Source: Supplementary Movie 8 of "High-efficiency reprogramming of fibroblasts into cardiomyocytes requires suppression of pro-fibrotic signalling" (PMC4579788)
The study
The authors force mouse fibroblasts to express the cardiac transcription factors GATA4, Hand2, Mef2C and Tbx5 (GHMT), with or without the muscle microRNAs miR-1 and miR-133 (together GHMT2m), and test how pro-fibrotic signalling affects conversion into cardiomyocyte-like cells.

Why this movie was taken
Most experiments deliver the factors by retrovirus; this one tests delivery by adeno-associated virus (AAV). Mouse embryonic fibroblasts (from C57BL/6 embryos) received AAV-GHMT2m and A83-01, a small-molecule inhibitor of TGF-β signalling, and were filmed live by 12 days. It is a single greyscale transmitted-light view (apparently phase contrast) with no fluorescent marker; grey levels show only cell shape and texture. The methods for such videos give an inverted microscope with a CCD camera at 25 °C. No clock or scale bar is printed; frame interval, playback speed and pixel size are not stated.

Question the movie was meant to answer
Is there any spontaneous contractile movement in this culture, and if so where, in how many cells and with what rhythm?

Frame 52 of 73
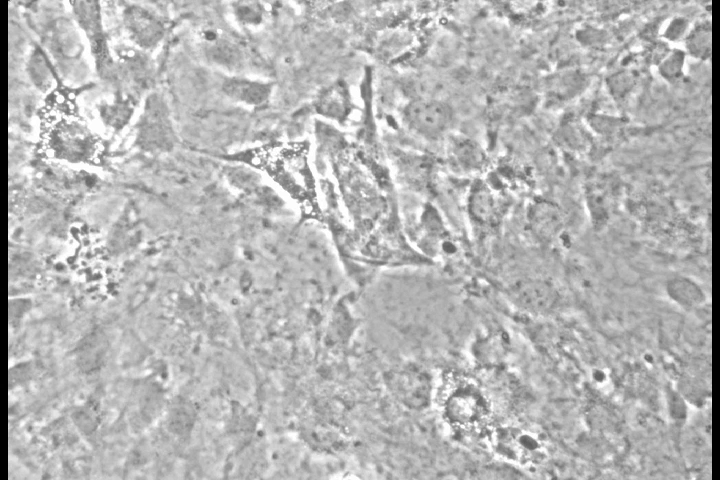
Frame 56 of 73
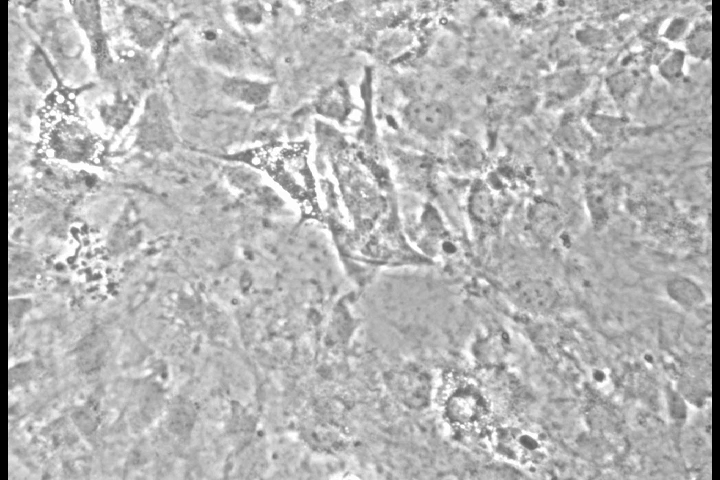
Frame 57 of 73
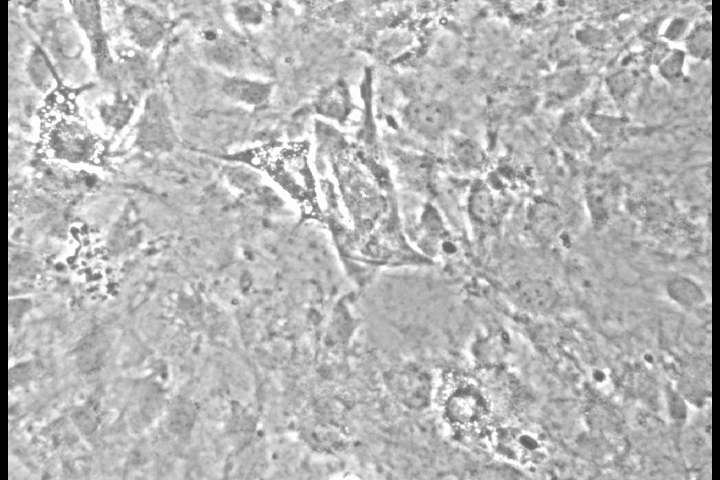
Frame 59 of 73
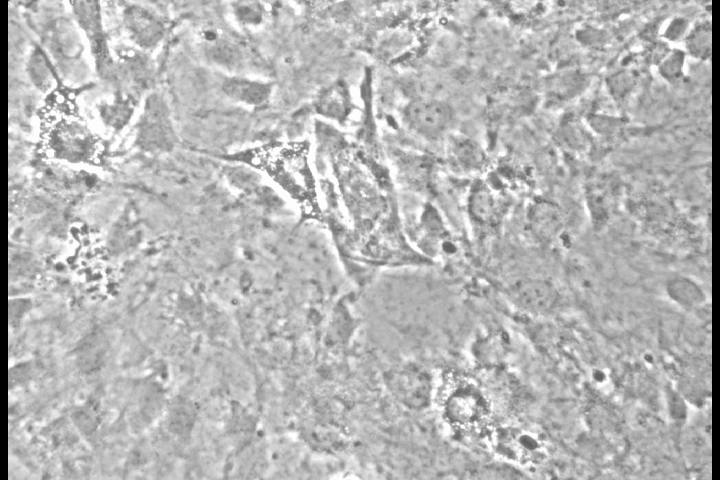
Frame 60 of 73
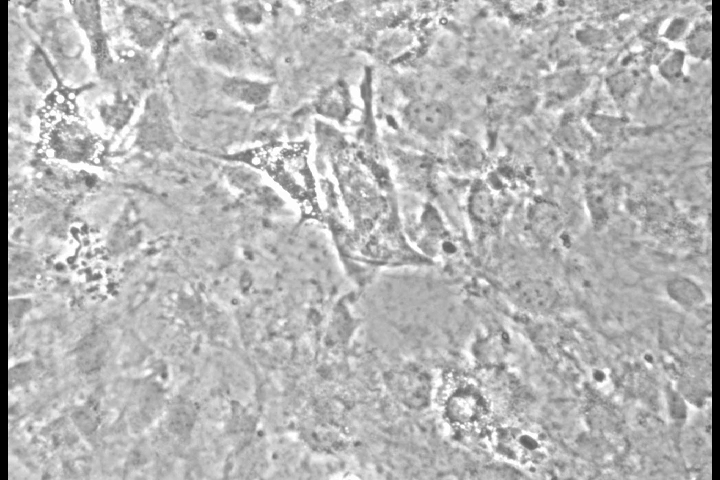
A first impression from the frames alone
One early, weaker beat runs in reverse order. Seen: the lower half shortens at frames 54-55, only about five frames after its last peak; the process side peaks at 57 and the process shortens at 58-59. The nucleus moves less than half as far toward the edge as usual. The usual order is back at 62-66. Inference: a second site near the lower edge released calcium early, before stores and filaments had recovered, a single-cell counterpart of an ectopic beat. It happens once, so whether it recurs is unknown.

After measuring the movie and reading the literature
Two halves usually alternate; once they coincide
In one beating body in a culture of reprogrammed cells, the upper part contracted two to six frames before the lower part in 6 of 7 beats, but in one beat the lower part moved at the same time or slightly first and the nucleus between them barely moved.

What cannot be tested comes first: this movie has no calcium signal, no membrane marker, no frame rate, and one odd beat in one body. The cause, and whether the body is one cell or two, stay open.

What is seen is an alternation. The upper part, below the long process, is drawn down; later the lower edge is drawn up; the nucleus between them swings towards the side that is pulling. With edge-only tracking the upper part leads in 6 of 7 beats, by 1.8, 2.5, 3.8, 5.5, 2.7 and 3.3 frames. In the sixth beat the lag is -0.7, or -0.1 to -0.3 when each beat is measured from its own foot. The sign holds in 45 of 45 region and threshold choices, which share the same frames. Loss of the delay is therefore firm; a true reversal is slight. Still patches barely move and keyframe jumps fall elsewhere.

The first reader was right that the lower half is early (5.5 frames after its previous onset, others 7.7-12.4) and that the nucleus hardly moves (0.07 px, others 0.59-0.79). But the upper half is on time and full-sized, and the lower half is within its range, possibly low, so a weak beat is not shown. The nucleus stays put because the two pulls nearly coincide (inference). The process base still follows the upper body, and the large tip movement is unsafe.

Is the lower movement passive? A recoil model that works equally well inside its fit and in later frames (0.067 px) doubles its error in the odd beat and predicts the wrong direction. That favours separate activity of the lower region. I prefer two loosely coupled domains in one cell; two touching cells remain a serious rival, since the paper shows connexin-43 between neighbours and adjoining regions fire separately in its calcium movie. A second starting site is possible, depleted stores are unsupported.

Other movies only hint at changing order: in other4, one end moves first in 2 of 4 beats and second in one, by unsigned pixel change.

The paper says only that AAV cells contract by day 12; its AAV figure, Supplementary Fig. 8, shows staining. The nearest paper opened describes local asynchronous calcium activity in nascent heart cells (PMC5059139). What is left is a modest new case: one body whose usual delay vanished in 1 of 7 beats. A long calcium recording with a membrane marker would decide it.

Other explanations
1. Two touching or overlapping weakly coupled cells: about 0.3. For: Cx43 between neighbours (Fig. 6a); adjoining regions fire separately in Movie 7. Against: no clear boundary and one obvious nucleus in the enlarged image. Not excluded.
2. A single ectopic wave rising from the lower edge and triggering the rest (the first reader's view): about 0.2, overlapping with the best explanation. For: lower, upper, process base in that order. Against: lower lead only 0.1-0.7 frame against usual delays of 1.8-5.5, and the upper half fires at its ordinary interval.
3. A beat in which both halves were activated together, with no reversal: about 0.3, also overlapping. For: -0.1 frame at the 25% onset.
4. Progressive delay then reset: about 0.05. Lags grow over four beats, but no upper beat is unanswered, and lag against recovery time gives rho +0.6, p 0.21, n=6, the wrong direction.
5. Passive recoil, tracking error or compression: about 0.08 for the body, likely for the process tip.
Figures 1-3 may overlap and do not sum to one.

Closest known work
Nearest opened: PMC5059139 (passages). Calcium transients in nascent mouse heart cells and ES-derived cardiomyocytes propagate within single cells or stay in small regions, asynchronous and variable. Same: immature cells, local activity. Differs: calcium rather than motion, partly before beating, no beat-by-beat change of order in the passages read. Left as new: in a fibroblast-derived AAV culture, motion of two regions with a delay of 1.8-5.5 frames that disappears in 1 of 7 beats.
PMC6209824 (opened, passages): asynchronous calcium release gives uneven contraction and waves in adult diseased myocytes.
PMC3069979 (opened, passages): cell-wide transients in all 96 hiPSC cardiomyocyte recordings; a contrast.
PMC517946 (abstract opening only): two separately beating myocytes brought into contact; parallel to the two-cell rival.
From memory, unchecked: multifocal contractile waves in isolated rat myocytes.

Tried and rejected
Whole-body PCA showed a weak odd beat, but it is dominated by the nucleus. A second component peaking at 57-59 is frame-wide and was not used. The tip excursion was discarded. My first statement that both halves were at or near maximum was withdrawn: with a local foot the lower half is 0.18 px and its right half is the lowest of seven. My first lag of -0.7 shrinks to -0.1 to -0.3 with that baseline. Recovery-dependent delay: not found. Kymographs of Movies 1 and 6 too mixed for per-cell claims.

